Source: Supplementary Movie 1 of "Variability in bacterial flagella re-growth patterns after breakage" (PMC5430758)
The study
The authors damage flagellar filaments of Salmonella enterica serovar Typhimurium, by mechanical shearing or with ultrashort laser pulses, and ask whether the filaments can grow again afterwards.

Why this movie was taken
It shows the laser method on one live cell. Strain EM800 (ΔfliO ΔflgM, flhDC promoter mutation) mostly makes a single flagellum; its flagellin carries a cysteine (FliC T237C) labelled with Alexa Fluor 546 maleimide, so the fluorescence reports the filament. The cell is stuck to a poly-L-lysine-coated coverslip. Cells were chosen whose filament spins on its axis, so it looks fuzzy, while that axis also gyrates slowly. Femtosecond pulses (about 75 fs, 780 nm) are focused at a fixed point to the right of the cell body; in these experiments the focus was about 2-3 µm from the body. Single greyscale panel, 100x objective, about 30 frames per second, 277 frames; no clock or scale bar is visible in the two frames checked, and the cell body may be barely visible.

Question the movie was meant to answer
What happens to the filament, and to its movement, when it meets the laser focus?

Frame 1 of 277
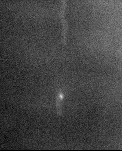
A Salmonella flagellum is a rotary machine: an ion-driven motor in the cell envelope turns a flexible hook, and the hook turns a long, hollow helical filament built from thousands of FliC subunits. In other work, filaments grow at the far tip, from flagellin exported unfolded through the central channel (PMC5300704), so a cut filament could in principle resume growth if its export apparatus and channel still work and its broken end can be capped again. Here poly-L-lysine holds the body, so motor torque spins the filament instead of propelling the cell. The laser is meant to damage the filament well away from the body, sparing the motor, once gyration carries the filament to the focus.

At the start, the compact bright spot is probably the Alexa 546-labelled filament pointing along the viewing axis, so that many FliC subunits overlap in projection. The faint, short rod beside it has the proportions of a Salmonella cell and is probably the dimly fluorescent, surface-bound body. One frame cannot show rotation or its direction. A second, wavy streak farther away probably belongs to another cell's filament. No break or encounter with the laser is evident yet.

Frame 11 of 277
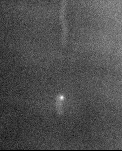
The flagellum appears intact and is probably starting a slow gyration. Over about a third of a second, the bright labelled spot creeps steadily a little sideways and toward the body while the faint rod beside it stays put. This immobility supports reading the rod as the surface-bound body, and the spot as the filament or its base.

A filament pointing largely along the viewing axis would look compact, because many labelled FliC subunits overlap in projection. The spot's change from slightly elongated to rounder fits a changing tilt, though a focus change could look similar. Gyration probably arises because the flexible hook lets the filament axis swing while the motor turns it. Spinning is much faster than this drift and remains blurred within each exposure. No filament reaches out to the side yet, and nothing shows cutting or loss of motion.

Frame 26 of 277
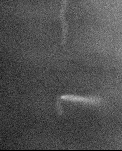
The motor-driven flagellum swings down out of the viewing axis and toward the side where the laser waits. Over about half a second, the compact spot opens into a streak roughly twice the body's length, while its proximal end stays pinned near one end of the immobile body. This supports the earlier idea that the spot was a filament seen nearly end-on. Growth cannot explain it, because known filament elongation takes minutes to hours. As the axis tilts, overlapping FliC signal spreads out, so the bright spot fades.

The axis first slants back alongside the body, then turns until it lies nearly at right angles to it, so this is gyration about a fixed base, probably allowed by the flexible hook. The filament stays fuzzy, broadest distally, consistent with continued fast spinning plus tip wobble and defocus. It now probably spans the 2-3 µm distance of the focus, but no kink, gap or detached piece shows damage yet.

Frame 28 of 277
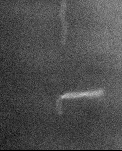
The motor keeps turning the filament while its axis sweeps on through a right angle to the body. In about 70 ms the axis swings by some 10-15 degrees around its pinned base, from slanting slightly back along the body to slanting away from it, while the body stays still. This is the same gyration continuing, and is still slow compared with spinning, which in free Salmonella filaments is known to exceed 100 turns per second.

The outer half, wide and dim before, is now narrower, brighter and ends more sharply, and the filament looks slightly longer. It has probably levelled into the focal plane, so more of its labelled FliC is sharply imaged; reduced tip wobble could contribute. The width remains blurred along the whole length, as expected for a spinning helix. The FliC signal is continuous from base to tip, so if the filament has reached the laser focus, it shows no visible break yet.

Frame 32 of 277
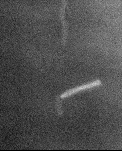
The filament is still whole and still spinning while its axis gyrates farther from the cell body. In about 0.13 s it turns roughly 17 degrees about the same pinned base, and its apparent length stays almost constant, so it is probably swinging close to the focal plane with no loss of FliC polymer.

As it swings, the distal part settles a few degrees behind the proximal part, giving the filament a shallow bow that lasts to the end of the interval. Viscous drag on a rotating, slightly flexible helix pivoting at the hook could explain this, as could a slight tilt. The laser holding the outer part back is possible, but neither its focus nor any damage is visible.

The labelled FliC remains continuous and evenly bright to a well-defined tip, and the envelope stays broad, so the motor is probably still delivering torque along the whole filament.

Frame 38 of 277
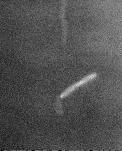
The filament keeps gyrating away from the body, but in steps rather than smoothly. Over about 0.2 s it turns roughly 12 degrees around the pinned base, slower on average than before. After a small initial advance, the axis nearly halts for about 0.1 s, even slipping back about 3 degrees, then covers most of the remaining angle in the last two frames.

During the halt, the part near the hook becomes more steeply inclined while the outer part hardly moves, deepening the bow; the filament then swings on with a shallower bow. The tip lags as before, so the steps probably reflect an interplay of hook-driven swing, viscous drag and filament stiffness. Brief contact with the coverslip is possible, and a laser effect cannot be excluded.

The labelled FliC remains continuous and almost constant in length, so no polymer has visibly been lost. The envelope stays blurred, consistent with continued motor-driven spinning; its brief distal broadening is probably wobble or defocus rather than damage.

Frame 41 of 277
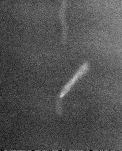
The filament swings faster and stays whole: its axis turns roughly 18 degrees around the pinned base in 0.1 s, with more than half of that in the last frame, so the near-halt of the previous interval has given way to acceleration. This supports a gyration that proceeds in fits and starts, perhaps because the hook's bending resistance and drag near the coverslip vary with filament orientation.

The filament turns almost as one piece, its tip still a few degrees behind. Its outer third becomes wider and dimmer toward the tip, probably because the tip sweeps the longest arc during each exposure, with some wobble or tilt out of focus. Fraying from laser damage is less likely, since the labelled FliC stays continuous and its length is essentially unchanged.

The axis is now approaching alignment with the body, swinging away from the side where the laser was aimed. This pass has therefore left no visible cut, and the blurred envelope suggests that the motor still spins the filament.

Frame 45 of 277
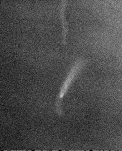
The flagellum is still gyrating toward alignment with the body, but the swing has slowed: the axis turns roughly 10 degrees in 0.13 s around its pinned base, in small steps with a pause midway. The last step is uneven. The part near the hook tilts a little further while the tip hardly moves, bowing the filament again, so hook-driven swing and distal drag probably still set this start-stop rhythm.

The outer third is sharp and bright early in the interval, then ends wide and dim while its tip is almost stationary. This weakens my earlier view that the long arc swept by the tip causes the blur. More likely the distal helix is wobbling, or rising out of focus as gyration carries the axis back toward the viewing direction. The labelled FliC still fades gradually, without a gap, kink or loose fragment, and the broad envelope remains consistent with motor-driven spinning, so there is no sign of laser cutting.

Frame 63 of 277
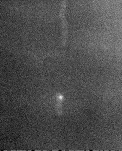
The gyrating flagellum swings back toward the viewing axis, so its filament is again seen nearly end-on. Over about 0.6 s the long streak collapses to a compact spot at the same pinned base, beside the unmoving body. Most of the shortening comes in the first 0.2 s: the outer half dissolves into a wide, dim haze while the axis comes into line with the body. A short stub then leans slightly past that line, and rounds up more slowly.

This supports the previous note's idea that the distal helix was leaving the focal plane. A laser cut could also shorten the filament, but the gradual fading, the lack of a visible fragment and the concentrated FliC signal at the base fit tilting better. The next sideways swing will test this, since an intact filament should regain its full length.

The end-on view seen about 1.7 s ago has returned, suggesting roughly one gyration cycle. Spinning itself cannot be judged in this orientation.

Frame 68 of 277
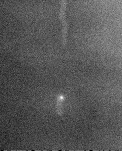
The filament stays nearly end-on for this sixth of a second, so gyration is in its slow phase. The compact FliC signal remains at the pinned base beside the still body and keeps its bright core, with only a slight hint of drift toward the laser side that barely exceeds the frame-to-frame jitter. When the axis points close to the viewing direction, even a real change of tilt would move its projection very little, so this stillness does not show that the motor has stopped.

The dim haze around the core is probably the distal helix, out of focus and still turning, although spin cannot be resolved here. No fragment leaves and the core does not abruptly dim, so there is no sign of a cut. Whether the full length survives remains open until the filament tilts down sideways again.

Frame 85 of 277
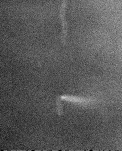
The flagellum has begun a second sideways swing, and its filament still reaches roughly its former length, about twice that of the body. This largely settles the test set earlier: the collapse to a spot was tilting towards the viewing axis, not cutting, although the tip is too dim to exclude a small loss.

For the first 0.2 s the filament stays nearly end-on. It then opens quickly, slanting back alongside the body before turning some 30 degrees in about 0.3 s to lie almost at right angles to it. The base stays pinned, and the route matches the first swing about 2 s ago, so the gyration repeats in the same sense, with a period near 2 s.

As the axis tilts down, the labelled FliC spreads into a continuous streak, broad and hazy distally, consistent with a spinning helix whose outer part is still out of focus. The filament is probably back within reach of the laser, but shows no kink or gap.

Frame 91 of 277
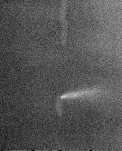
The motor-driven filament sweeps through a right angle to the body on its second pass and still shows no break. Its axis turns roughly 20 degrees in 0.2 s around the pinned base, again in fits and starts: it advances for the first 70 ms, nearly stalls for about as long, then swings on through most of the remaining angle in the last 70 ms. The stall comes about 30 degrees earlier in the swing than the near-halt on the first pass, where the filament ran smoothly through this orientation. A fixed obstacle is therefore unlikely; fluctuating hook bending, drag or passing surface contact could cause it.

During the stall the outer part fans out and dims, then narrows and brightens again as the swing resumes. Lasting laser damage would not reverse like this, so wobble or a brief tilt out of focus is more likely, though a transient push by the laser cannot be excluded. Labelled FliC stays continuous and reaches at least its earlier length, which makes the small tip loss left open in the last note less likely. The blurred envelope remains consistent with spinning.

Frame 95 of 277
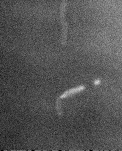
The flagellar filament meets the laser, which probably bleaches a band of its labelled FliC without cutting it. The signal is continuous at the start; about 70 ms later a dark gap opens at roughly 70% of the way from base to tip, and within another 70 ms the band is at background. The still-labelled proximal part spans about 60% of the filament and ends abruptly, unlike the gradual fading caused by tilt.

The bright spot beyond the gap is the last fifth of the filament. It is nearly as bright as the proximal part, and its tip lies at the same distance from the base as the intact tip did on the first pass. It sharpens as it swings into focus, as the intact tip did at this orientation. A severed piece should lag or drift, yet this one keeps pace through the whole swing, with the usual lag of a few degrees. Loss of fluorophores in a filament that still holds together therefore explains the gap better than a break, although hidden structural damage is possible.

The flagellum gyrates on by about 15 degrees, still blurred as if spinning. The first pass crossed this orientation with no bleaching, perhaps because pulses were off or the filament missed the focus in height.

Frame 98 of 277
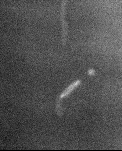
The filament swings on as a single rod with a dark band, which strengthens bleaching over cutting. In 0.1 s its axis turns roughly 17 degrees around the pinned base, little in the first frame and then quickly. The labelled tip segment turns by the same angle, stays at the same distance from the base and trails the proximal part by only 2-3 degrees, the same lag as in the intact filament on its first pass. A free fragment should lag or drift away. Following the swing also argues against optical trapping at the fixed laser focus. The filament core therefore probably still runs through the dark band, even though its FliC no longer fluoresces there.

The tip segment briefly broadens across the axis before rounding up again, probably because the helix end moves around its turning circle or slightly out of focus; bending at a weakened site is possible. The labelled proximal part keeps its length and a blurred envelope, consistent with a motor that still spins the whole filament.

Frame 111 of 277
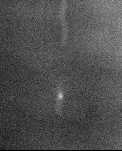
The flagellum keeps gyrating and its tip segment goes on following it, as expected if the bleached filament is still joined. In the first 0.13 s the labelled proximal part turns a little over 25 degrees around the pinned base; the tip segment keeps its distance from the base and trails by only a few degrees. It then fades to a haze and is lost from view as the filament tips towards the viewing axis. The intact tip faded at nearly the same orientation on the first pass, so the segment is probably carried out of focus rather than detached.

The labelled proximal part shortens over the next 0.1 s or so to a compact spot at its base, much as the intact filament did about 2 s earlier. This is therefore probably tilt, not further loss of FliC. The gyration rhythm has not changed sharply, as expected if the motor still swings a rod of the same length. The blurred, spindle-like envelope before the collapse fits continued spinning. The next sideways swing should show whether the tip segment is still in place.

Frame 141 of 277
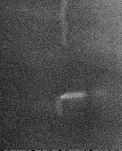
The flagellum completes another turn of its gyration and still carries its tip segment, the test set in the last note. A dim patch of labelled FliC lies beyond the dark band, in line with the proximal part and at the same distance from the base as before. A free fragment should have drifted away during the roughly 1.5 s since the laser encounter, so the filament very probably still runs unbroken, though non-fluorescent, through the band. The patch is faint only because the tip is just coming into focus.

For about 0.5 s the filament stays nearly end-on beside the still body. It then opens quickly, slanting back along the body before swinging to just past a right angle. The route and pinned base match the earlier passes, and the cycle takes about 1.7 s against 2.1 s before, so hook and motor were probably spared. The dark band has neither refilled nor moved, as expected if bleached FliC stays locked in the polymer. The broad, even envelope suggests continued spinning. The filament is now close to the orientation at which it was bleached, so a second exposure is imminent if the pulses continue.

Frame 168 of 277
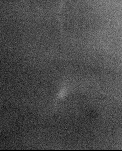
The filament is cut, and the shortened flagellum gyrates faster. As it crosses the orientation where it was bleached, the tip segment dims briefly but keeps pace until about 0.17 s into the interval. One frame later it trails the stump by about 9 degrees, and within 0.1 s more by over 25, far beyond the few degrees of every earlier swing. The joint through the dark band has therefore parted, very probably because this second laser exposure broke the already damaged FliC polymer. The freed piece drifts on a little, turns back and fades, as expected for a fragment diffusing out of focus.

The stump now swings ahead at some 10-15 degrees per frame, collapses towards the viewing axis and is back at the same orientation about 0.6 s after its last pass, with no piece beyond it; the previous cycle took 1.7 s. Rotational drag rises steeply with length, so losing the outer part can explain much of this, and the motor evidently still drives the stump.

The body and neighbouring filament dim together in less than 0.1 s just after the cut, which means a shift of focus rather than bleaching. It also makes the freed piece look briefly sharper.

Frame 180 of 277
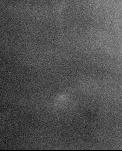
The shortened flagellum keeps gyrating, and its stump tips back towards the viewing axis. The labelled FliC streak shrinks to a compact blur at the base within about 70 ms, then stays short for the remaining third of a second while its slant changes, until it starts to lean out again on the laser side. It resembles the earlier end-on phases, so tilt explains the shortening better than another cut. The motor probably still drives the stump in the same sense, but spin cannot be judged in this view.

A broad, dim haze lies beyond the stump and grows while the stump tilts, without moving. It is centred close to where the filament was bleached and cut, so it is probably out-of-focus light or material at the laser focus rather than the freed piece, which should drift. The piece itself is not seen. The change of focus blurs the stump, so its length cannot be measured precisely, but its labelled part was unchanged on its last sideways pass and its new end probably lies within the dark band.

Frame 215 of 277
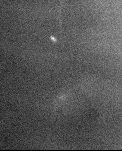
The shortened flagellum is still gyrating at its faster pace. Over about 1.2 s its stump, pinned at the same base, swings through the laser side twice, about 0.5 s apart, and starts a third swing at the end. Each time it opens from a compact blur into a short oblique streak that turns in the same sense as before the cut. This fits a short rod with less drag swinging on an intact hook, so the motor probably still drives it, although spin cannot be resolved.

No tip segment follows the swing. The haze beyond the stump stays at the place where the filament was cut, so it is not the freed piece.

That piece has probably come back into view elsewhere. A compact labelled spot sharpens out of a haze beyond the body's flagellated end midway through the interval, shifts for about 0.1 s and vanishes; some 0.3 s later it reappears close by, sharpens into a short rod and settles. Its total signal roughly matches the tip segment's before release, and its distance from the cut fits diffusion of a micrometre-sized filament piece. The path was not seen continuously, so the identity is likely rather than proven.

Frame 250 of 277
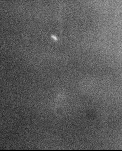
The shortened flagellum is still being swung by its motor, and a little faster. Its labelled FliC sharpens into a short oblique streak and fades to haze three times over about 1.2 s at the same pinned base, roughly every 0.45 s against about 0.5 s before. Each streak turns in the same sense, so this is continued gyration in and out of focus rather than random wobble. Spin itself cannot be resolved, and no distal piece follows the swing. Further quickening after the cut cannot come from that cut alone; motor speed, surface drag or an unseen change in length could contribute.

The compact bright rod persists. It rocks by some 30-40 degrees, first turning one way, then back, while barely moving from its place. A free micrometre-sized filament fragment should drift and tumble more, so this one is probably now tethered or loosely stuck. Its steady brightness remains close to that of the lost tip segment, so it is probably that piece, settled after diffusing away.

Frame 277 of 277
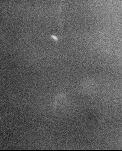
The shortened flagellum is still swinging on its motor at the end. In the last 0.9 s its labelled FliC sharpens into a short oblique streak twice, about 0.25 s and 0.7 s into the interval, turning in the same sense each time before fading to haze at the same base. The streaks are dim, but their spacing continues the rhythm of about 0.45 s. No tip segment follows the swing.

The separate bright rod steepens by roughly 30 degrees, lingers there, then turns back within about 0.3 s, hardly leaving its place. This reversible rocking fits Brownian motion of a short filament piece loosely held at the surface; it is probably the lost segment, though its path was not seen throughout.

Overall, the filament was first bleached in a band by the laser, very probably cut there on the next pass, and the remaining stump went on gyrating faster to the end, so the hook and motor were probably spared. Regrowth cannot be judged: filament elongation takes minutes to hours.

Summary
A rotary motor in the cell envelope of *Salmonella* turns a flexible hook, which spins a hollow helical filament of FliC. Here the body is fixed, so the filament stays blurred, consistent with spinning (too fast to resolve), while its axis gyrates about a pinned base. From 0 to 3 s the intact filament, about twice the body's length, alternated between nearly end-on and sideways, with a period near 2 s and in uneven steps. At about 3.1 s, on its second sideways pass, a band of labelled FliC about 70% of the way to the tip went dark within 0.1 s, but the tip stayed in line and followed the swing through another cycle: the laser had bleached the filament, not severed it. At about 4.9 s, just after the next crossing, the tip segment abruptly fell behind and drifted off, so the filament was cut. The stump swung back within about 0.6 s and kept gyrating in the same sense, every 0.4-0.7 s, until 9.2 s. A focus shift just after the cut dimmed the body, stump and neighbouring filament. A short labelled rod of matching brightness appeared from about 6.6 s and later settled; it is probably the lost tip.

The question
The movie answers this largely. The first laser encounter bleached a band (continuous at frame 91, dark by frame 95) while the tip kept its distance from the base and its usual lag of a few degrees through frame 146. On the second encounter the filament was cut: the tip trailed by about 9 degrees at frame 147 and by over 25 at frame 150. Movement survived and quickened: equal orientations recurred after about 2.1 s, then 1.7 s before the cut, and 0.6 s after it. The hook and motor were therefore probably spared. The pulse timing is not visible, and the first sideways pass (frames 24-45) left no mark, so pulses may have started later or the filament missed the focus in height. Spin rate cannot be measured, and regrowth is not tested.

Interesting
1. One exposure removed the fluorescence and a second parted the polymer. Bleaching may need less energy than breaking FliC contacts, or damage may accumulate. High confidence in the order, low in the mechanism. Test: vary pulse energy and number of crossings, and examine bleached bands by electron microscopy.

2. Gyration quickened at release of the tip, not at bleaching, although the cycle had already shortened slightly. Drag on a swinging rod rises roughly with the cube of length, and a stump of 60-80% of the original could swing about 2-5 times faster, near the observed change. The further rise from about 1.9 to 2.3 cycles per second later is not explained by one cut. High confidence in the quickening, moderate in drag as its cause. Test: track many cells with focus lock, relating gyration period and motor speed to stump length.

3. The intact filament swung in steps with a small steady tip lag, but its near-halts came at different orientations on the two passes, about 30 degrees apart. This argues against a fixed obstacle; fluctuating hook bending, surface drag or passing contact could cause it. Moderate confidence in the stepping, low in its cause. Test: repeat without laser, with hook-length or hook-stiffness mutants and varied viscosity.

